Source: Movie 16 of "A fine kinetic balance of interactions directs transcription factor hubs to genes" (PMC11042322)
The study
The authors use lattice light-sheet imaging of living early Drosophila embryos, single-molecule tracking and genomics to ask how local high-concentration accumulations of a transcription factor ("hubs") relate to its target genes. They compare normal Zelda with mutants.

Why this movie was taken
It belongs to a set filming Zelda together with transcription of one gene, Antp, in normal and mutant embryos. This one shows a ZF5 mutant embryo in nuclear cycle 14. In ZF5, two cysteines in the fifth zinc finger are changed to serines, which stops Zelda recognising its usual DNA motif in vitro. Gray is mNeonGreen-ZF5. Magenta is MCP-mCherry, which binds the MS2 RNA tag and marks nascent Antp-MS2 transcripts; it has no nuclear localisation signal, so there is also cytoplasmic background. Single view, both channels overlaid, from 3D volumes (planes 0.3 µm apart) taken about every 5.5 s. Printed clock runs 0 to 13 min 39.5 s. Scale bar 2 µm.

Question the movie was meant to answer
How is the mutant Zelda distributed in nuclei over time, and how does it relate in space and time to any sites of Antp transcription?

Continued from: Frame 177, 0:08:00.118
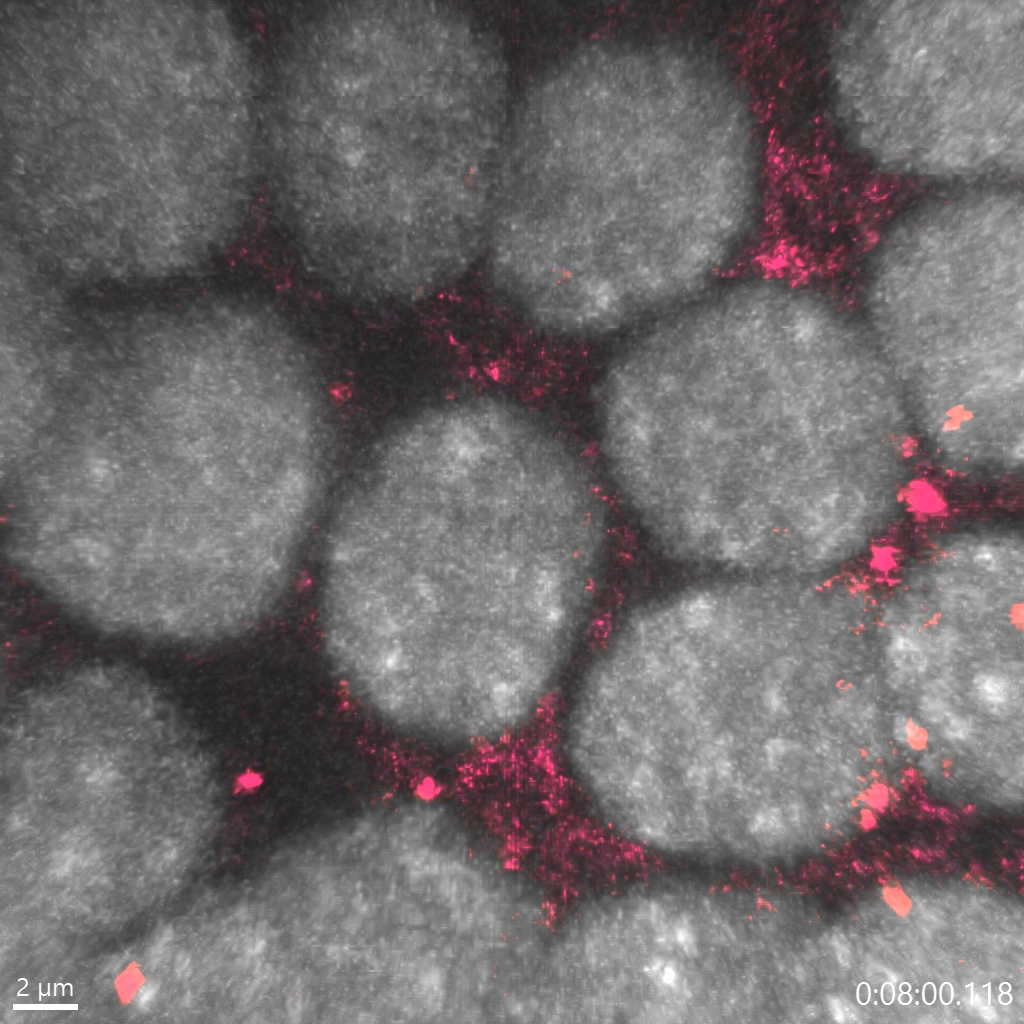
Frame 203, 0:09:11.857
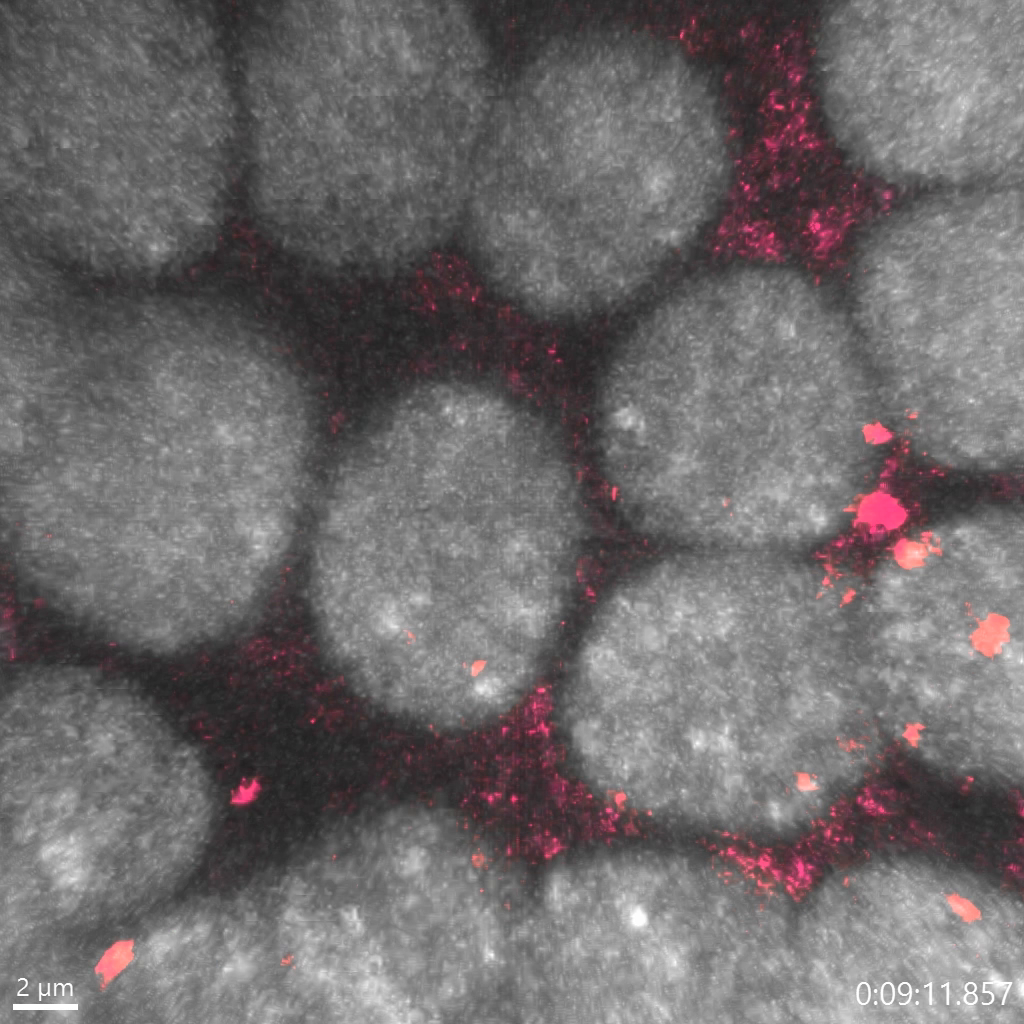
Mutant Zelda keeps forming foci at the lower pole of the central nucleus, but the MCP that reappears there is probably not renewed Antp transcription. An irregular MCP spot comes into view at about 8:44, stays near the lower pole until 9:06, then lies about 1.4 µm away, against a ZF5 focus, at 9:11, when a second faint spot is also present. That is an unusually large shift for one chromatin locus in about 5 s. Unlike the earlier site, this MCP covers the ZF5 signal without adding to it, so it most likely lies just above or below the nucleus, where ZF5 is scarce, and its contact with the focus is a superposition. A true site at the very top or bottom of the nucleus cannot be excluded. On this reading the pause in detectable Antp output continues even though ZF5 foci are present.

ZF5 also forms a focus on the flank of the nucleus up and right by 9:11, with no MCP partner.

Two cytoplasmic MCP bodies on the right meet and become one larger body by about 8:36, as coalescing aggregates would. The clump bordering the lower-right nucleus breaks up, and a compact MCP spot appears inside that nucleus's outline at 9:00 and 9:11, probably a fragment of it.

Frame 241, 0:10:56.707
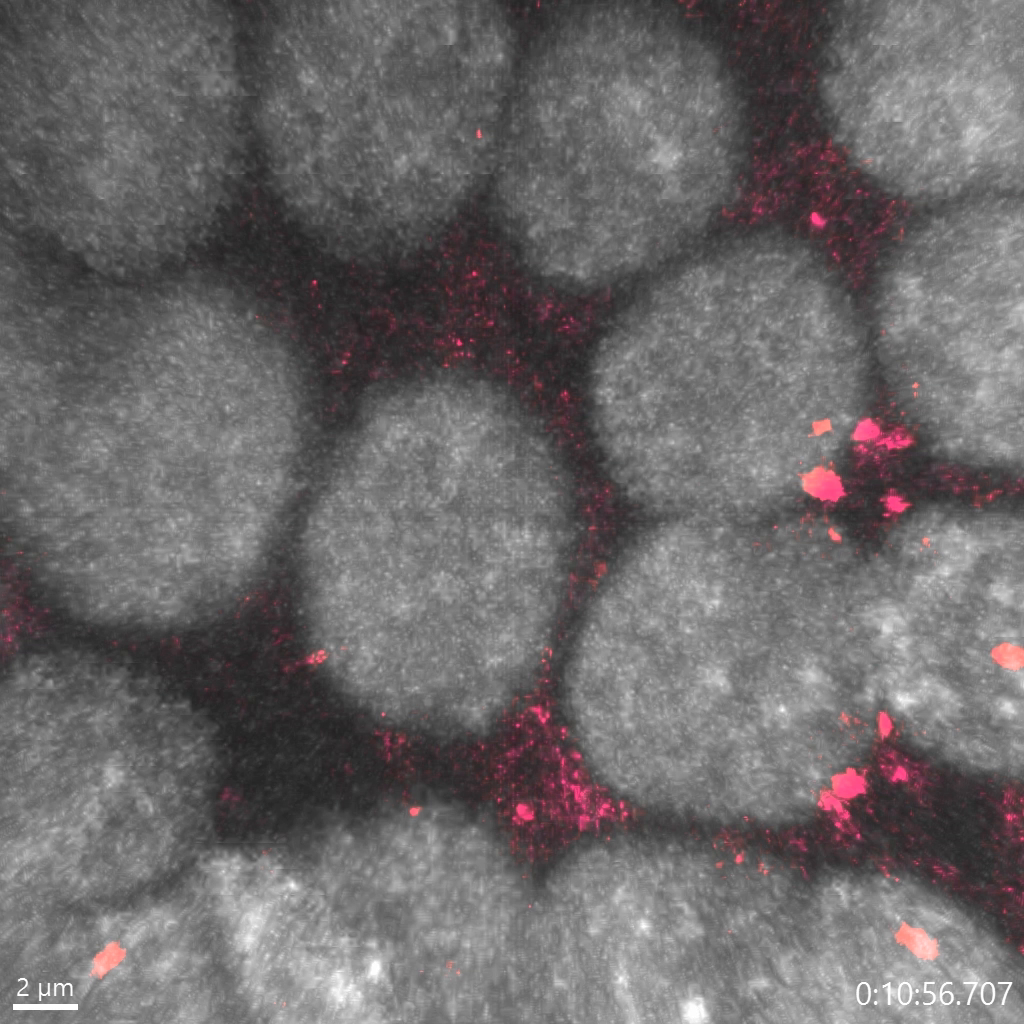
Mutant Zelda loses its large accumulations in the central nucleus: enrichment at the former Antp site's position drops from roughly 1.4 to 1.2 times the nuclear level after about 10:00, and by 10:56 ZF5 looks almost evenly spread, despite a brief focus at the lower pole near 10:29. MCP at that pole is small and intermittent through about 10:12, becomes a larger body at 10:34–10:40 and is gone by 10:56. Since it still covers ZF5 without adding to it and ends at the nuclear edge, it is probably passing cytoplasmic MCP. No Antp output can be confirmed here, so this joint loss says little about whether foci and transcription are linked.

The nucleus at the right keeps a rounded MCP spot inside its outline throughout, but it too only covers the ZF5 signal and is about twice as wide as the earlier central site. An aggregate above or below the nucleus explains it better than transcription. The brightest ZF5 foci there form along the opposite flank.

The lower-right nucleus's candidate now looks wrong: its spot reaches the border and merges into cytoplasmic MCP clumps. A large cytoplasmic body similarly comes to overlap the edge of the nucleus above, while that nucleus's flank ZF5 focus disappears by about 9:28.

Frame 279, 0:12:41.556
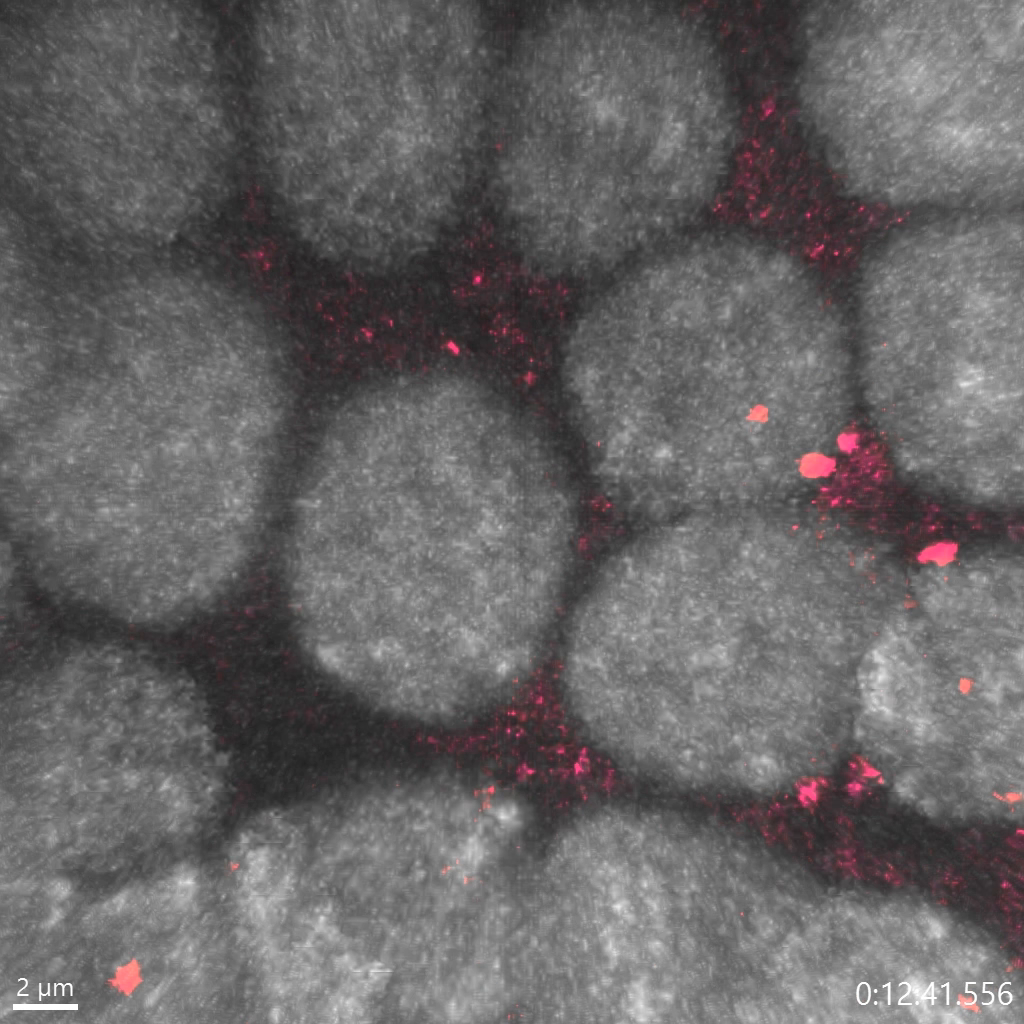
No Antp output is detectable in the central nucleus, while mutant Zelda begins to accumulate there again. ZF5 stays nuclear and mostly even, but a distinct focus forms at the lower pole around 12:22–12:27 and modest enrichments remain there by 12:41, none with a sustained MCP partner. A brief MCP fleck near 12:19 lies on the other side of the pole and covers ZF5 without adding to it. ZF5 can therefore re-accumulate without obvious transcription, although cytoplasmic MCP is now much fainter than at the start, so a weak site could be missed.

The right-hand nucleus's large MCP spot persists to about 11:49, then is cut off by the field edge. A smaller spot appears in its ZF5-rich flank at 12:25, but a spot lies roughly 2 µm farther inside by 12:41, too far for one chromatin locus to move comfortably. With no clear sign that they share the nucleus's depth, these are more likely overlying cytoplasmic MCP particles. Another MCP spot, just inside its upper border, gives way to a body at the border, again probably an aggregate.

The lower-right nucleus gains several lower-pole ZF5 foci at 11:32 that mostly disperse by 11:49, without matching MCP. In the bottom-left nucleus, MCP persists without a large adjoining focus and is irregular, so it is not a convincing site.

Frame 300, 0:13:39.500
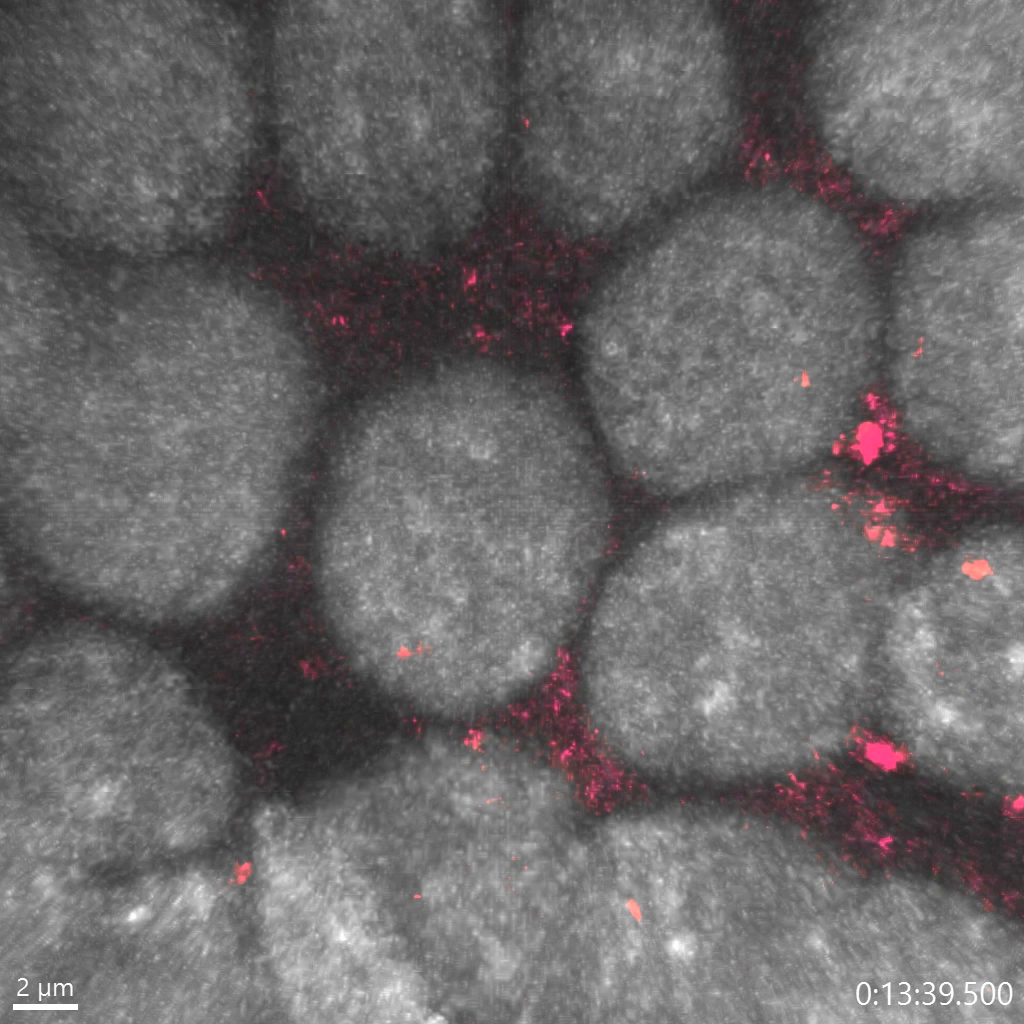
Antp transcription in the central nucleus is not convincingly resumed by the end. MCP reappears over its lower part from about 13:14 and lasts to 13:39, but it lies 2–3 µm across from the earlier site relative to the nucleus, changes between compact and straggling shapes, and covers the ZF5 signal without adding to it. It is therefore more likely cytoplasmic MCP above or below the nucleus than a new burst. Mutant Zelda shows only modest enrichment beside it, and its clearest focus lies several micrometres away on the opposite flank.

The right-hand nucleus keeps a ZF5-rich flank throughout, yet a small MCP spot meets it clearly only around 13:09. ZF5 also brightens in the lower half of the lower-right nucleus by 13:31–13:39 without MCP. The nucleus up and right has a recurring small MCP spot without a large ZF5 focus, but the border bodies merging beside it keep its identity uncertain.

Overall, ZF5 still forms changing accumulations to the end, without any MCP spot here that can be placed firmly inside a nucleus. These last frames therefore show how the mutant protein is distributed, but not how it relates to Antp transcription.

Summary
Zelda normally enters nuclei, binds CAGGTA-like motifs, helps open chromatin and forms short-lived hubs. The ZF5 mutant, reported to lose motif recognition in vitro, stays nuclear throughout this nuclear cycle 14 recording, with a fine-grained pool and changing large foci. Some foci come and go within 10–20 s, while others recur or remain near a nuclear pole for about a minute.

One probable Antp site stands out. In the central nucleus an MCP spot is present from 0:00, moves inward by 1:40, and fluctuates until it is lost around 5:58–6:15. Its signal adds to that of ZF5, as it should when both lie at the same depth, and as MCP spots well inside nuclei do in the paper's normal-Zelda Antp movie. A second such spot appears briefly, from 0:18 to 1:18, in a nucleus cut by the field edge. Later MCP over the central nucleus (8:44–10:51 and 13:14–13:39) and the large spot over the right-hand nucleus cover ZF5 without adding to it, so they are probably cytoplasmic MCP above or below the nuclei. Cytoplasmic MCP bodies change and merge meanwhile.

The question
The movie answers partly. Mutant Zelda is clearly nuclear and unevenly distributed, with dynamic foci that vary between nuclei (0:00, 2:47, 9:11). The probable Antp site usually has ZF5 close by: while it was visible, ZF5 within about 1 µm exceeded 1.4 times the nuclear level in 80% of volumes, against 34% at the mirrored position in the same pole and 5% at random positions. The contact is not constant, since MCP persists with little enrichment at 2:07–2:17, and it is not sufficient, since foci remain near that position at 6:15–8:00 without detectable MCP. This resembles normal Zelda hubs at hunchback, which contact the active gene often but not stably (PMC6307861). Because depths are overlaid, and this is one site in one nucleus at a focus-rich pole, the movie cannot show whether ZF5 contact influences Antp. In the normal-Zelda movie several nuclei carry MCP spots inside them, but different embryos and regions prevent a rate comparison.

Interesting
1. ZF5 foci cluster at the lower pole of the central nucleus and recur near the same pole in some neighbours. They might mark clustered pericentromeric heterochromatin, which gathers apically by genome activation (PMC8116211). The recurrence is moderately certain, the identity speculative. Co-imaging HP1a or satellite-DNA probes, with nuclear orientation resolved in 3D, would test this.

2. The Antp site is surrounded by more ZF5 than its mirror position, and that position stays enriched after MCP is lost, until about 10:00. The gene might sit in a ZF5-rich neighbourhood whether or not it is active, or the pole itself might simply be asymmetric. Confidence is low. Labelling the Antp locus independently of transcription and measuring ZF5 around it in 3D would distinguish them.

3. Cytoplasmic MCP forms compact bodies, two of which apparently merge by 8:36, while the mean cytoplasmic signal falls about threefold by the end. MCP could be condensing or binding exported MS2 RNA, though bleaching and focus could explain the dimming, which also makes late weak sites easier to miss. The bodies are clear, the mechanism is not. MS2-free embryos, Antp RNA FISH and bleaching controls would test it.

